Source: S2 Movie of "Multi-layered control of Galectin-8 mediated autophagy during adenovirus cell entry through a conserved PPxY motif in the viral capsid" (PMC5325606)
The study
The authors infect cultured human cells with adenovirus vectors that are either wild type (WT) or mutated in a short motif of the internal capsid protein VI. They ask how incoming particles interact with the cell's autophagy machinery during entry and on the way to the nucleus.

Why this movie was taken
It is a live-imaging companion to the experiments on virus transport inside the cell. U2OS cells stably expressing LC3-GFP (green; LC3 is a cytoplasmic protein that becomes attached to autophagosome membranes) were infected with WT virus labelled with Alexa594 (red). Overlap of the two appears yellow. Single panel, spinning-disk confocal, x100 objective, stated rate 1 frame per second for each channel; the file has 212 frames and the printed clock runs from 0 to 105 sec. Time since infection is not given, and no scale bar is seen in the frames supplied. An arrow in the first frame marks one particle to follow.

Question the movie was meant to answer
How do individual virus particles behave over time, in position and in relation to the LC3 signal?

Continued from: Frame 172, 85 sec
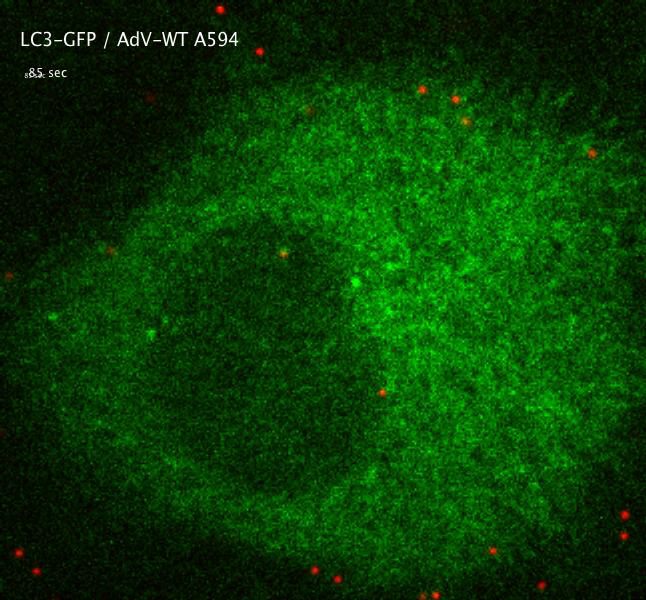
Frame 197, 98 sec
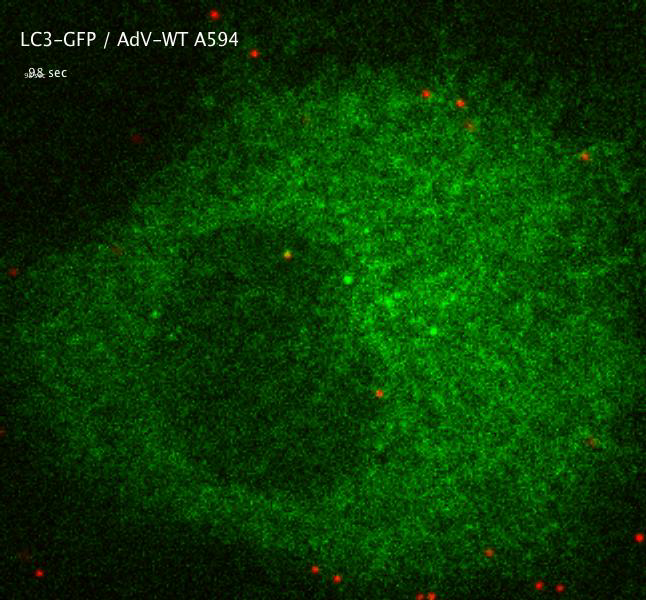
The cell now holds the arrowed virus and its LC3-marked compartment almost still over or under the nucleus, so the long run has ended in a stall. For 13 seconds the virus shifts by only about half a particle diameter, and viruses at the upper margin drift similarly. LC3 keeps the same small displacement, in the same direction as at the periphery, although the pair now lies elsewhere in the cell; this favours a fixed shift between channels over a one-sided LC3 patch. LC3 on the virus brightens by about half from 85 to 98 seconds, and the virus brightens too, so the weak LC3 just after the run was probably a matter of focus. The persistence supports continued association with an LC3 compartment. Motor activity has probably paused or been opposed by tethering; neither enclosure nor degradation is visible.

The brightest perinuclear LC3 punctum steps about one diameter toward the nucleus, mostly at 87 to 89 seconds, then jitters. Another fades and a further one appears by 94, probably focal changes rather than turnover. The nuclear-edge virus hardly moves and still lacks LC3. An LC3-negative virus becomes visible inside the lower-right margin by 96, but its entry was not captured.

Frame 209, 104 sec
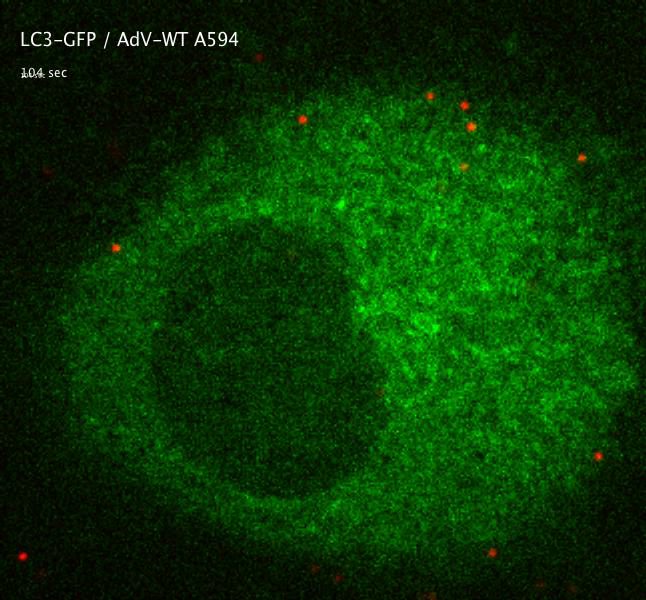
The cell still holds the arrowed virus and its LC3-marked compartment together: they stall until 103 seconds with little change in position or overlap, so neither escape nor enclosure appears. By 104 both fade in place as the focal plane jumps. The nucleus now excludes LC3-GFP more sharply, so this is probably a mid-nuclear plane, and viruses lying off the cell's lower margin dim while several upper-margin ones sharpen. The pair was therefore probably beneath the nucleus, near the cell base. The nuclear-edge virus fades with it, which revives my earlier idea that its contact with the nucleus may be partly projection.

Virus-free LC3 stays more mobile. A new punctum becomes clear at the nucleus's upper edge by 101 seconds, shifts outward, then back. The bright one below it dims at the same time and is lost, probably through focus rather than turnover. An LC3-negative virus at the lower-right margin steps about two diameters outward at 99 to 100 seconds, then mostly holds, consistent with loose surface binding.

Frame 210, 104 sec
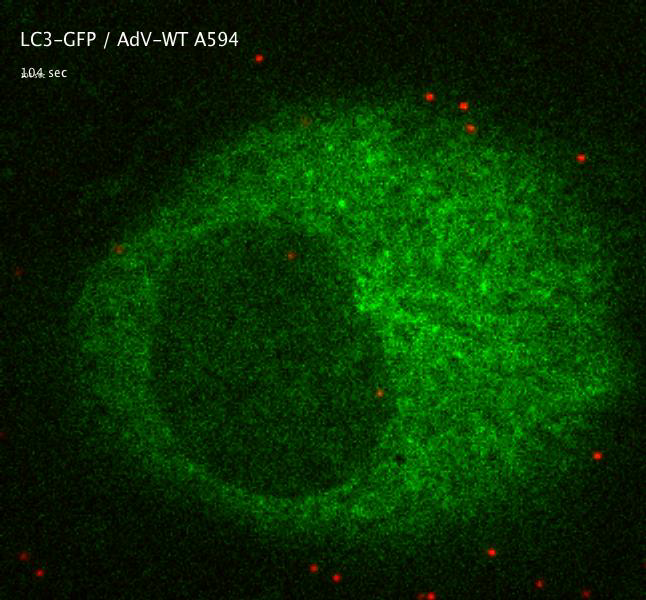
The cell shows no new behaviour within this clock second; the focal plane shifts again. The arrowed virus reappears faintly at almost the same place against the nucleus, and the nuclear-edge virus sharpens where it was. Both had therefore only left focus, and their stall continues. No distinct LC3 punctum is clear against the arrowed virus now, but after the earlier losses and returns this cannot be read as release, LC3 removal or degradation.

Viruses off the lower margin sharpen while two near the upper margin are nearly or wholly lost, yet the nucleus still excludes LC3-GFP. The two channels may have been caught at different depths, so my placement of the pair beneath the nucleus is less secure. The virus-free LC3 punctum at the nucleus's upper edge stays put, while small puncta clearer beyond it probably entered focus rather than formed.

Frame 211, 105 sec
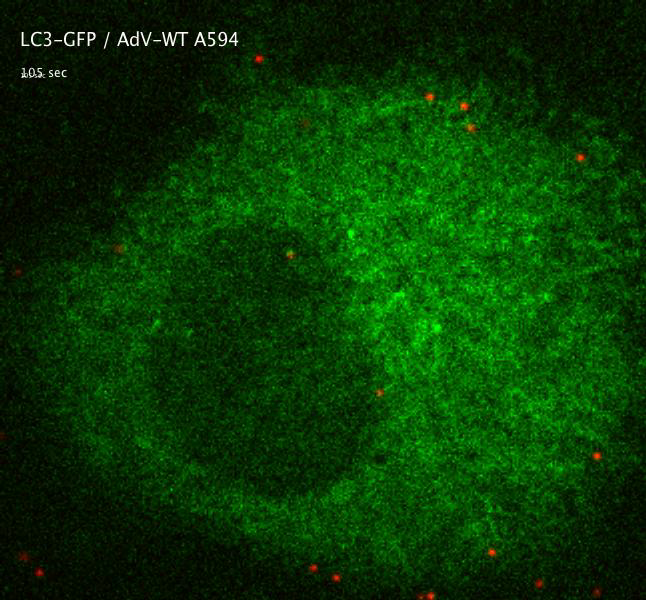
The arrowed virus ends the movie still associated with LC3. Viruses keep nearly the same positions and sharpness, while LC3-GFP now shows a broader cell and a blurred nuclear border. The LC3 channel has therefore probably dropped toward the wide, adherent base, where virus was already in focus. An LC3 signal again overlaps the arrowed virus against the dim nuclear area, so its absence a moment ago was probably a depth mismatch, not release. This makes my placement of the pair beneath the nucleus likelier again.

Several upper-margin viruses that seemed outside the cell now overlap its spread edge, so they may lie on or under it; they did not enter in this second. The punctum at the nucleus's upper edge is lost and others appear, a focal change rather than turnover. The nuclear-edge virus remains still without clear LC3.

Overall, the movie supports linked, stop-and-go transport of one virus with an LC3-marked compartment, but shows neither definite escape nor degradation.

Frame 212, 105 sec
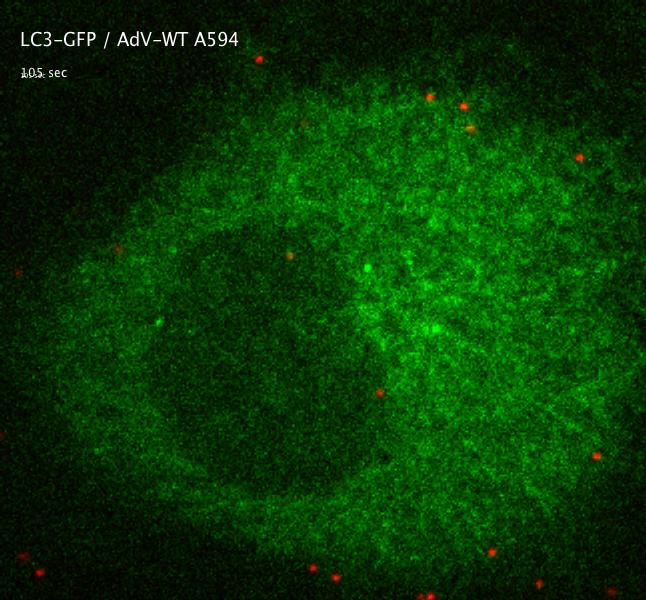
The arrowed virus still has LC3 signal overlapping it and stays stalled, so neither escape nor degradation is visible at the end. The pair keeps its place against the nucleus while the LC3-GFP plane shifts back toward mid-cell, where the nuclear outline is clearer. Because the overlap survives this shift, my placement of the pair beneath the nucleus is less secure than I said; its depth remains unresolved.

A compact, virus-free LC3 punctum is again clear beside the upper part of the nucleus, and another sharpens near its far edge. Both probably returned to focus, since new autophagosomes would not be expected to form within a second. The bright perinuclear punctum nearby holds its position.

The nuclear-edge virus and most margin viruses also hold still. One dim virus beyond the lower-right margin moves about two diameters away from the cell, consistent with loose binding or drift in the medium. One upper-margin virus overlaps weak LC3 signal, but diffuse cytoplasmic LC3 could explain that.

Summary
Adenovirus enters by endocytosis and, in other work, protein VI ruptures the endosome. LC3 can then mark the damaged membrane while the capsid escapes and moves along microtubules to the nucleus [PMC9342788]. Here, most viruses lie near the cell margin without an LC3 punctum. The arrowed one is paired with LC3 from 0 sec and held at the periphery for about 60 sec. Most of its slow inward creep there is shared by LC3-negative virus at the same margin, so it is probably cortical flow and not motor transport.

The pair runs inward at 62 to 65 sec with one brief reversal, sweeps along the margin at 68 to 71, then runs to the nuclear area at 78 to 84 and stalls over or under the nucleus until 105. LC3 lags during each run but lies on the stretch the virus has just covered and rejoins it at each stop, as expected if LC3 is exposed just before virus. These bursts fit motors acting after a tether gives way, with dynein probably driving the nuclearward run. Virus-free LC3 puncta also run and pause. Focal jumps at 66 to 67 and 104 to 105 sec explain several brief losses of LC3.

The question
The movie answers this well for one particle. Particles differ: most hold still or wander without LC3, while the arrowed virus alternates long stalls with fast runs. It can be followed through every fast run, and the authors' arrow marks it again at 71 to 73 and at 83 to 85 sec. LC3 goes with it on all three, so the virus travels to the nuclear area with its LC3-marked compartment, and no escape is seen. In the companion movie, another virus sits still at the periphery while LC3 builds up on it over about 25 to 30 sec. Together they suggest that LC3 can be gained before transport and kept during it. Rupture, enclosure and degradation cannot be judged, and one followed particle cannot show what is typical.

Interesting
1. The virus seems able to move while still attached to LC3-marked membrane, so leaving that membrane may not be required before transport. The shared travel is fairly certain; whether the motors bind the capsid or the membrane is unknown. Simultaneous two-channel imaging with galectin-3 or galectin-8, and capsids unable to bind dynein, would help. The constant LC3 displacement is not a clue, since it points the same way wherever the pair is and in the companion movie.

2. The runs are very fast. The margin run covers about three quarters of a nuclear width in 2.5 sec, roughly 4.5 to 6 µm/s if the nucleus is 15 to 20 µm wide, against 0.2 to 2 µm/s for directed adenovirus motion elsewhere [PMC3185697]. The clock may run fast, since the stated rate of 1 frame per second would make 212 frames last about 212 sec. A scale bar and true time stamps would settle this; nocodazole would test the track.

3. The LC3-negative virus near the nuclear edge drifts to lie within the nuclear outline, then runs back out to the edge at 47 to 55 sec. It may be a free capsid or lie in an intact endosome, so LC3 is not evidently needed for movement. The run is fairly certain; its compartment is unknown. Endosome and microtubule labels would help.

4. LC3 on the arrowed virus is weak just after the last run, then recovers to about 60% of its starting level by 98 sec, while the virus signal is itself about 30% lower than at the start. Focus explains much of this, so I have low confidence in any true LC3 loss. Volumetric tracking of WT and protein VI-mutant virus would test it.

